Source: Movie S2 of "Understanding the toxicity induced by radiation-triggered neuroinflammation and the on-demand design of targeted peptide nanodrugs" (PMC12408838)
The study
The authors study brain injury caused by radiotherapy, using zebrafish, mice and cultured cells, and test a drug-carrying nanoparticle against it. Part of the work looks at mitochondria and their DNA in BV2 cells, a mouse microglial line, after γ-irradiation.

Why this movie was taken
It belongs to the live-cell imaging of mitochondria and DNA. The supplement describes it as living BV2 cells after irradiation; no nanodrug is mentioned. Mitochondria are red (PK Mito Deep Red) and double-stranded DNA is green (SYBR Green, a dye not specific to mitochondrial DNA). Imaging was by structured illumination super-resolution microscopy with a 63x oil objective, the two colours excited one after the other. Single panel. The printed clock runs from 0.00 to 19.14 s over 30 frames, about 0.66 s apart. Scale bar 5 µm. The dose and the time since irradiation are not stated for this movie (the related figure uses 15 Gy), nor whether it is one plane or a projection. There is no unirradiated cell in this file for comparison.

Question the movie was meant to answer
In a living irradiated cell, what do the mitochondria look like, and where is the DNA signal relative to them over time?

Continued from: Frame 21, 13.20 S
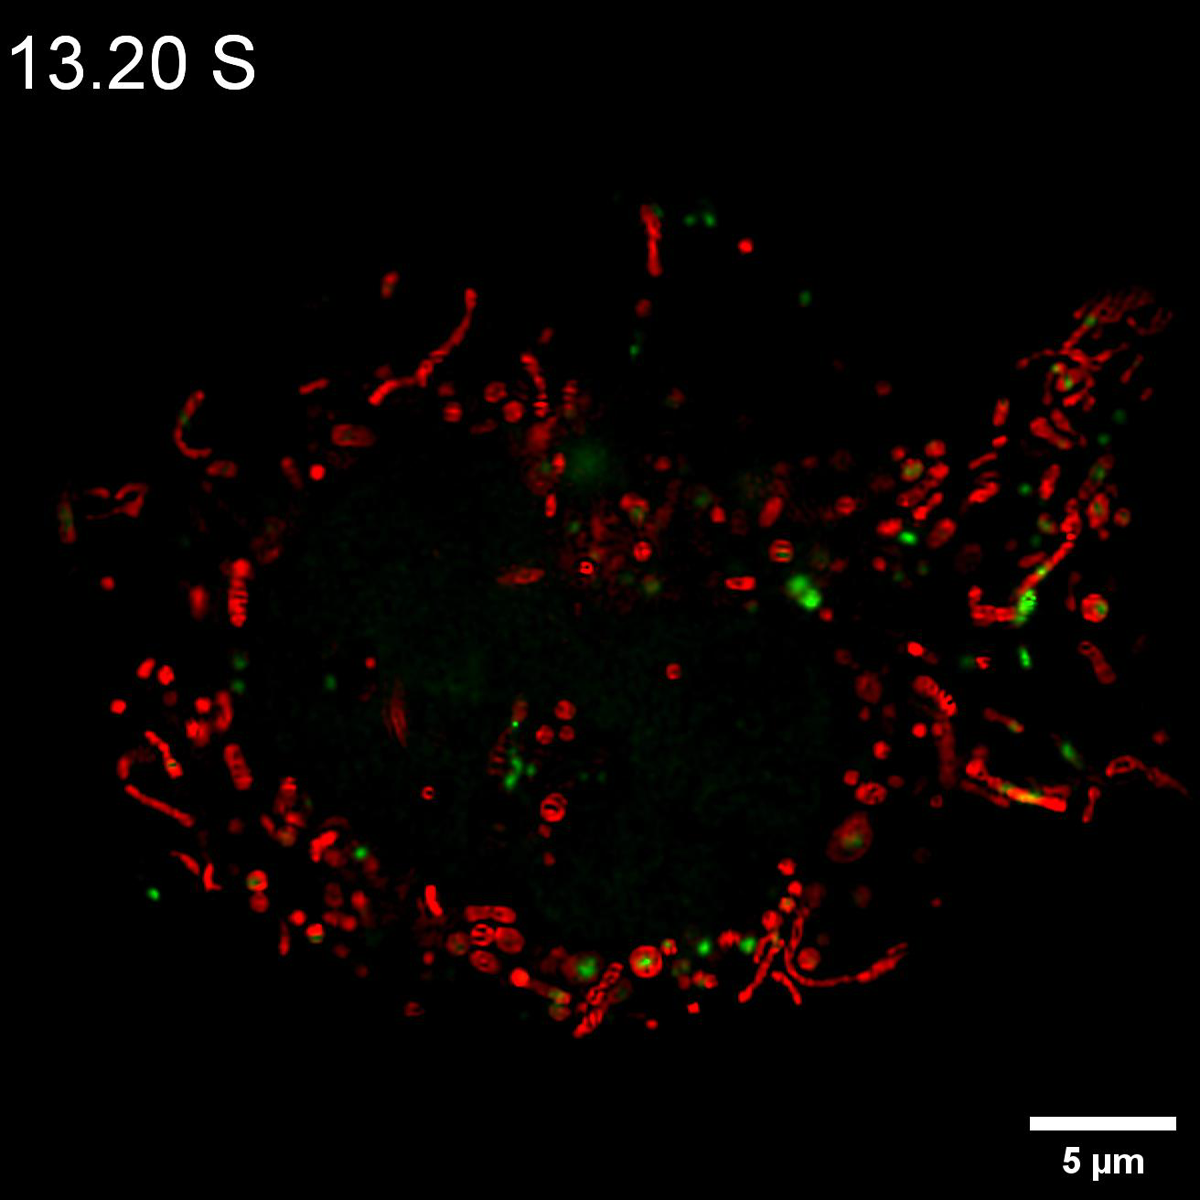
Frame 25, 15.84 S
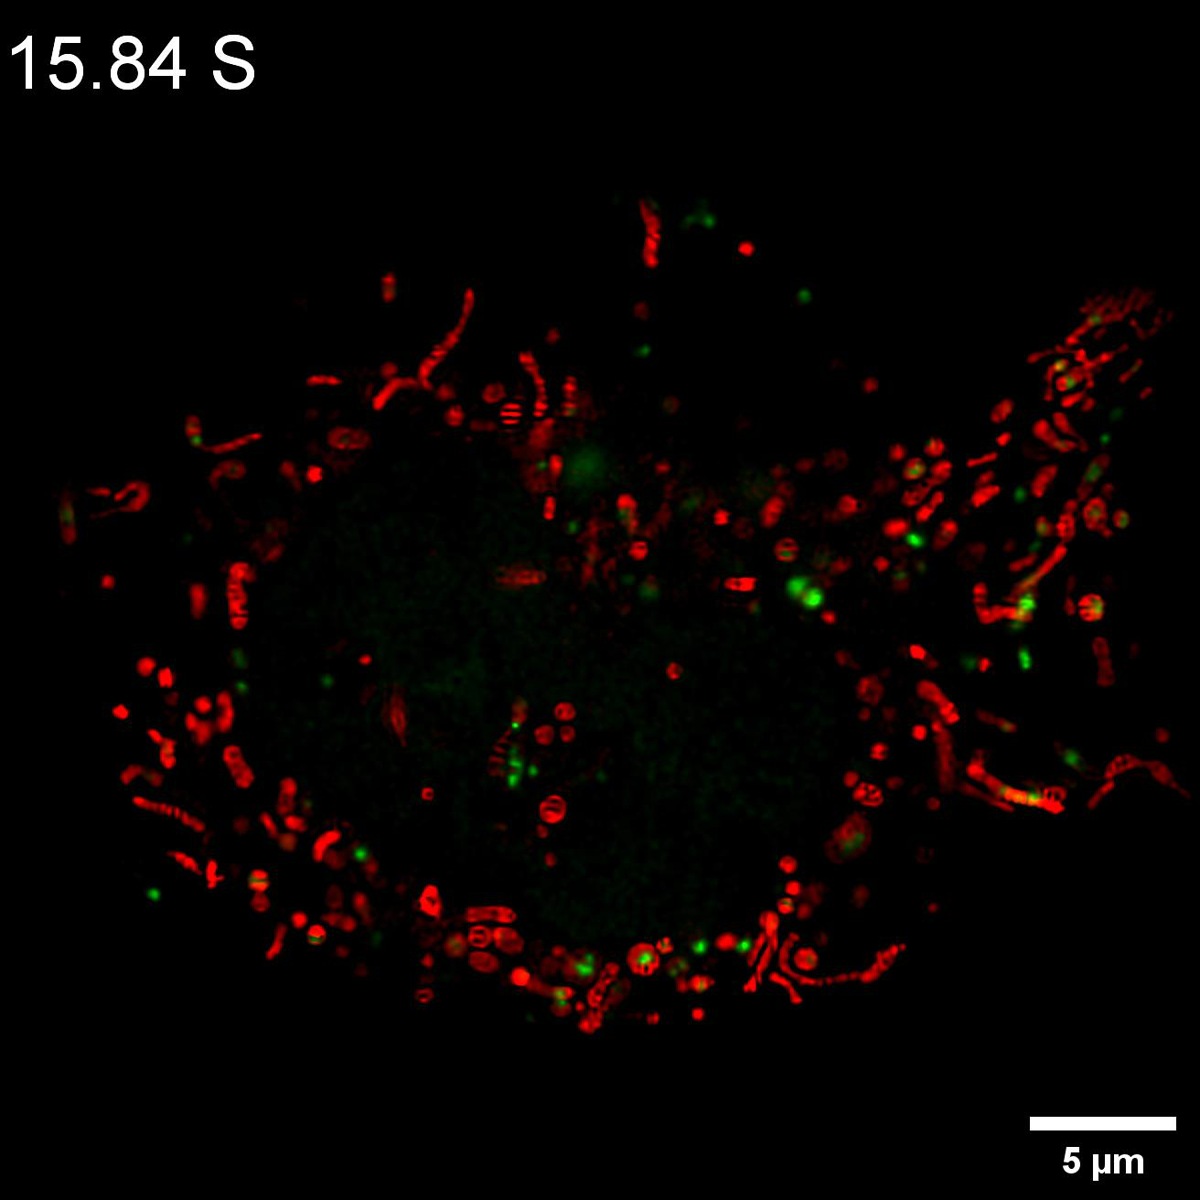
The cell is pulling a mitochondrion around a bend. Over about 2.6 s, the hooked tubule near the upper left edge lengthens its inner arm by about 1.5 µm while its outer arm shortens. The coordinated change suggests a motor drawing the membrane along a microtubule, although tilt could contribute. Its DNA spot moves about 0.8 µm down to the bend and brightens, staying with the shortening outer arm, as if the nucleoid is carried by the trailing membrane and does not ride at the leading tip.

On the lower left, the gap between the DNA-bearing hooked piece and its thin neighbour widens to about 0.5 µm. Unlike the earlier loosening, it stays open, but two touching organelles parting would look the same as fission. Nearby, a rod with DNA at one end folds, shortening from 2.2 to 1.6 µm. At the lower nuclear border, the long curved tubule and the small rod it reached stay together, which is either fusion or close apposition.

The swollen mitochondrion still encloses its DNA and the bright pair holds, so again no release is seen. Similarly oriented stripes now cross several unrelated mitochondria, which strengthens my caution about reading every band as a crista.

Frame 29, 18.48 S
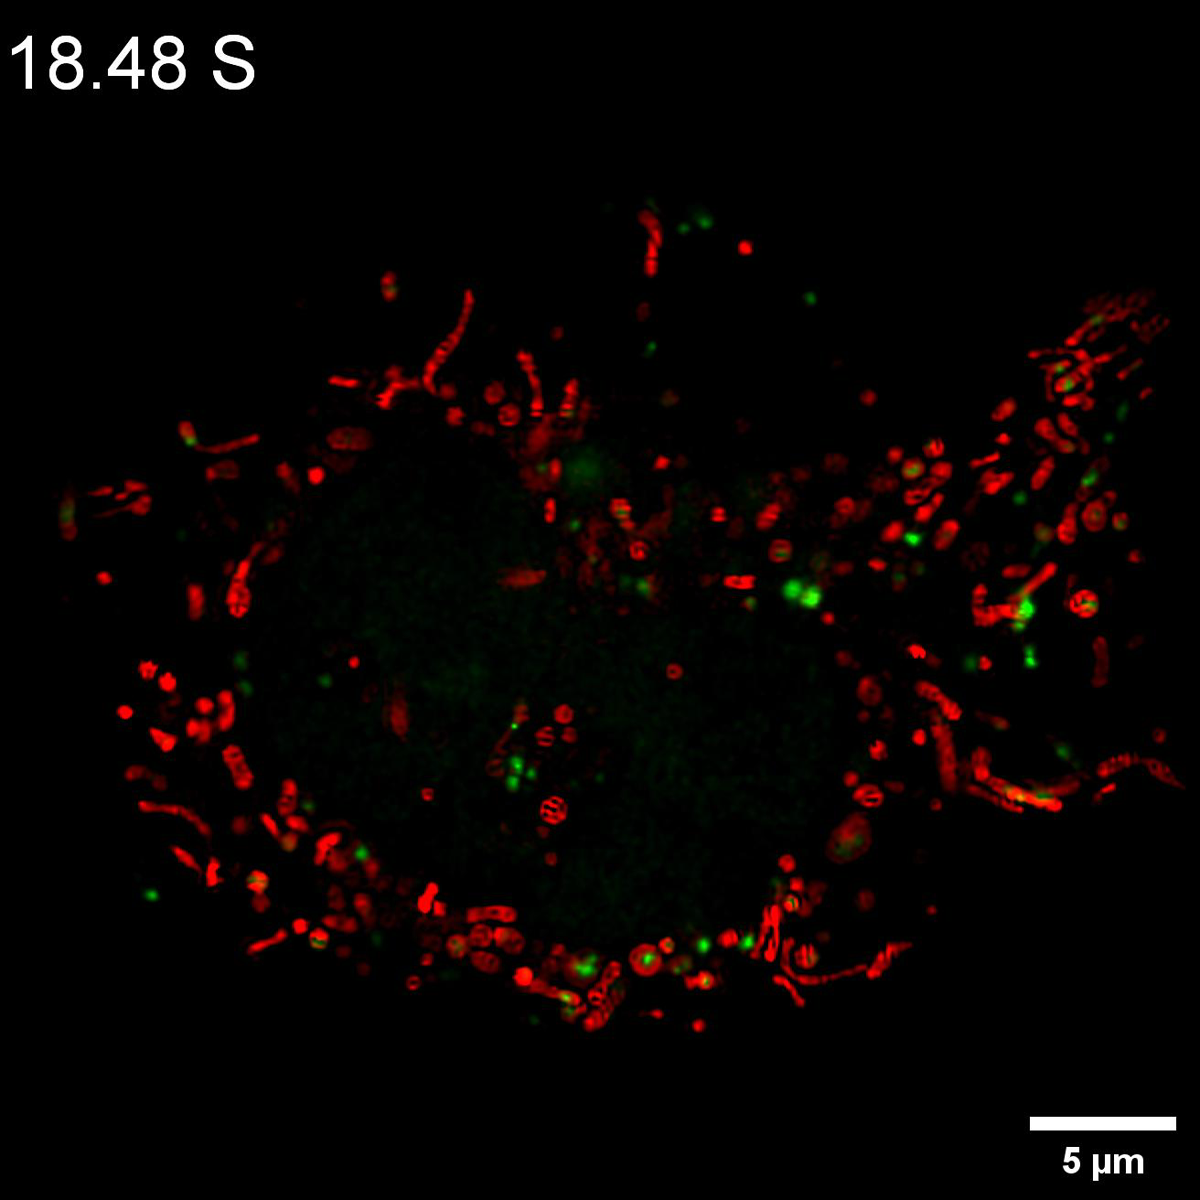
The cell separates two mitochondria that had been in contact from the start. In the extension, a long straight tubule parts from a ring-shaped mitochondrion at 16.50 s, and the gap widens steadily to about 0.7 µm as the tubule draws back. This is the cleanest separation so far. It could be fission or a tubule pulled off a neighbour, since neither Drp1 nor the outer membrane is marked.

Transport goes on in bursts. Near the upper edge, the short rod covers about 0.7 µm and closes on the long tubule, and a straight tubule at the lower nuclear border moves about 1.2 µm along its axis. On the left flank, a stout mitochondrion becomes a bulb with a thin tail, mostly in the second half of the interval, much like the change at 5.28 s. On the lower left, the folding DNA-bearing rod compacts to about 1.1 µm, half its starting length, so some round mitochondria form by folding up and need no division.

The hooked tubule keeps its bend, with a thin neck joining its DNA-bearing end to the longer arm. In the extension, the DNA that had merged into a short rod resolves into two spots again, favouring jostling or turning within one compartment. The swollen mitochondrion and bright pair hold, and no DNA is seen leaving a mitochondrion.

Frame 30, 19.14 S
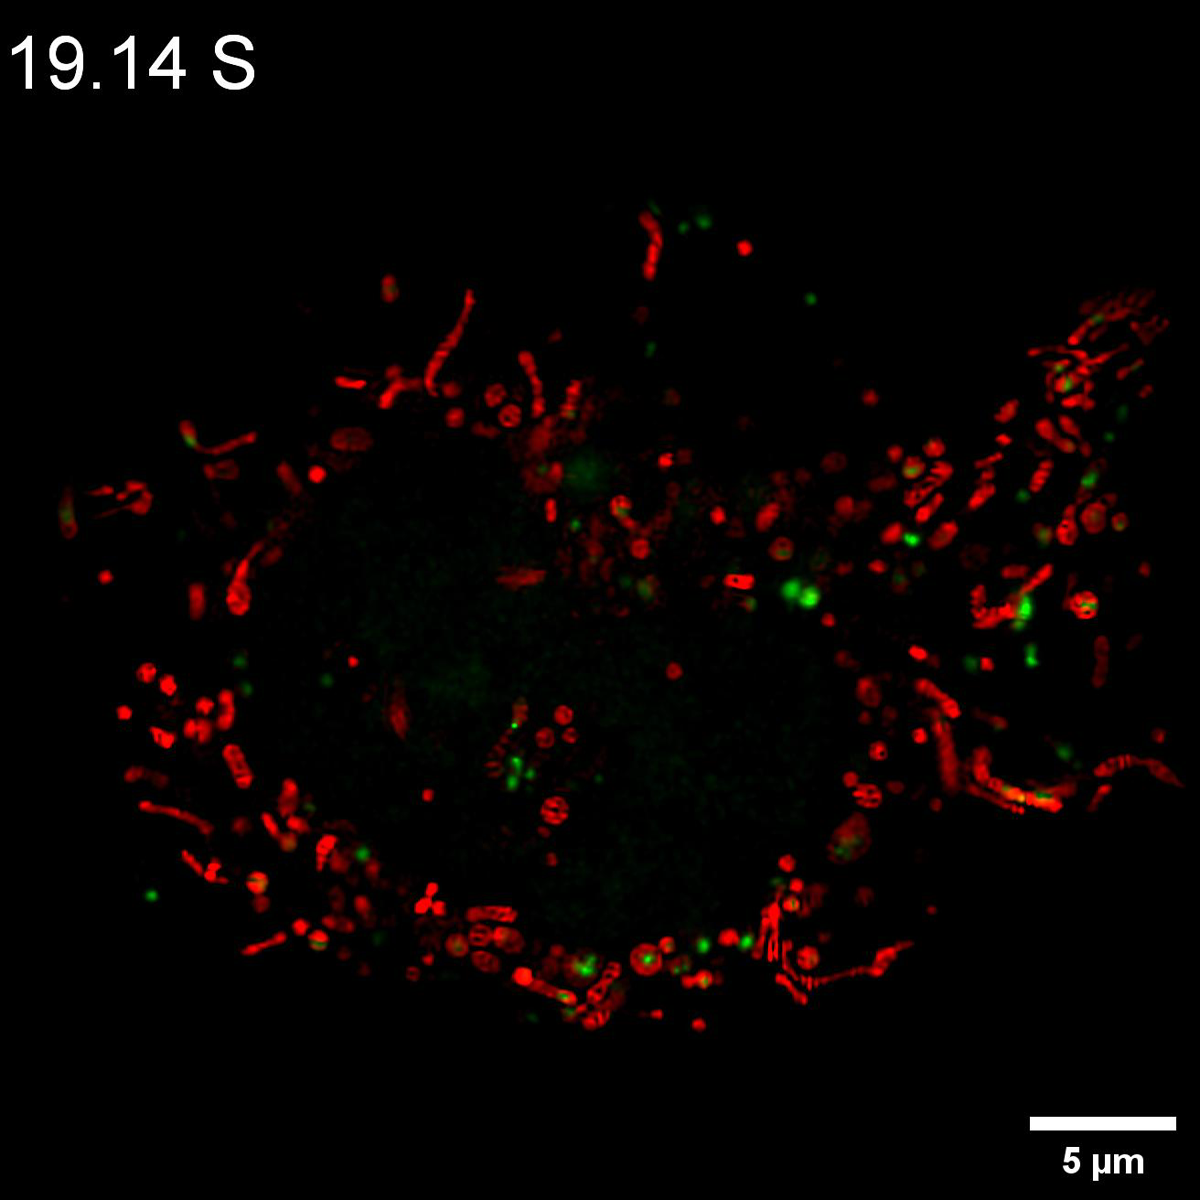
The cell made no large move in this last 0.66 s, and its DNA stayed put. The swollen mitochondrion beside the nucleus still holds its DNA, though both its membrane signal and its DNA are about 40% weaker than at the start while the bright pair is almost unchanged, so the loss is local and could be focus or a failing organelle. The bright pair stays at the nuclear border, and the two DNA spots in the extension look partly joined again, so their repeated splitting and merging probably sits at the resolution limit.

The two late separations, on the lower left flank and in the extension, remain open. Internal bands still change in mitochondria that hardly move: the dark centre of a rod near the bright pair sharpens into a single hole. Cristae can remodel within seconds in other cells, but such sudden switching points largely to reconstruction.

Over 19 s, this irradiated cell keeps mobile, flexible mitochondria, but the number of long ones falls by about a quarter through folding, tilting and separation. About half of the DNA spots lie on mitochondria. DNA without clear mitochondrial signal was present from the start; its release was never seen, though earlier release remains possible.

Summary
This irradiated BV2 microglial cell kept its mitochondria moving and changing shape for 19 s, with little movement of most of their DNA. From 0.00 s the population was mixed: many short or round mitochondria around the nucleus, with longer tubules toward the edge and in the extension. Transport was intermittent and probably motor-driven along microtubules. A short rod near the upper edge ran outward about 1.9 µm in 2 s, reversed, and had come back about 4.3 µm by 19.14 s. A tubule near the upper left edge bent by 10.56 s and was clearly hooked by 15.84 s, carrying its DNA about 0.8 µm to the bend. A stout mitochondrion beside the nucleus grew a tail at 5.28 s, lost it, and regained it by 18.48 s. Early separations reversed, but two late ones, at 13.20 s on the lower left and at 16.50 s in the extension, stayed open and widened to about 0.7 µm. They are candidates for fission; parting of touching organelles is not excluded. A tubule and a small rod that met at about 10 s stayed together, a candidate for fusion. Long mitochondria became about a quarter fewer. A swollen mitochondrion held DNA throughout, although its membrane and DNA signals fell by about 40%.

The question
The movie answers this partly. It shows short, round and swollen mitochondria beside persisting tubules (0.00 and 19.14 s). About half of the DNA spots lie mostly on mitochondria, clearest in the swollen mitochondrion (0.00 and 5.28 s) and the round, DNA-centred one at the lower nuclear border. Nearly four in ten, including the bright pair at the nuclear border, have almost no mitochondrial signal on them from 0.00 to 19.14 s. In the companion movie of an irradiated cell, 86–99% of DNA spots lie on mitochondria, so bare DNA is not common to every irradiated cell. No DNA is seen crossing out of a mitochondrion, and in apoptotic cells release was followed over minutes (PMC6120664), so 19 s may be too short. The movie cannot tell released DNA from DNA in depolarised or out-of-focus mitochondria or lysosomes, and without an unirradiated cell it cannot attribute either pattern to radiation.

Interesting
A DNA-bearing mitochondrion in the extension loses over 90% of its PK Mito signal while its DNA falls by 60%, most of that in the first seconds. Bare DNA can therefore appear without DNA leaving an organelle. Depolarisation or focus could explain it; a potential-independent outer-membrane marker and z-stacks would separate them.

Elongated mitochondria decline in number here and, in the companion movie, grow rounder over 39 s. Imaging light can swell and round mitochondria, although PK Mito dyes reduce this (PMC8161535). Radiation and imaging effects therefore cannot be separated; unirradiated cells under the same light would test it.

A DNA-positive body over 1 µm wide, above the nucleus, drifts about 1.4 µm nucleus-ward, loses its bright speck by 10.56 s, and dims while spreading, as if leaving focus. It could be a lysosome, autophagosome or micronucleus, the last being a known product of irradiation. Lysosome, LC3, lamin and cGAS markers would separate these.

The nucleus holds most cellular DNA yet stains far more weakly than small cytoplasmic spots. The related dye SYBR Gold also favours mitochondrial nucleoids at low concentration and depends on membrane potential (PMC6143240), so dye uptake may shape this signal too. Anti-DNA staining and a depolarising drug would test it.

Many small mitochondria show no DNA signal. Fragmentation may have left some without nucleoids, or the dye may miss them; TFAM labelling with and without Drp1 inhibition would test this.

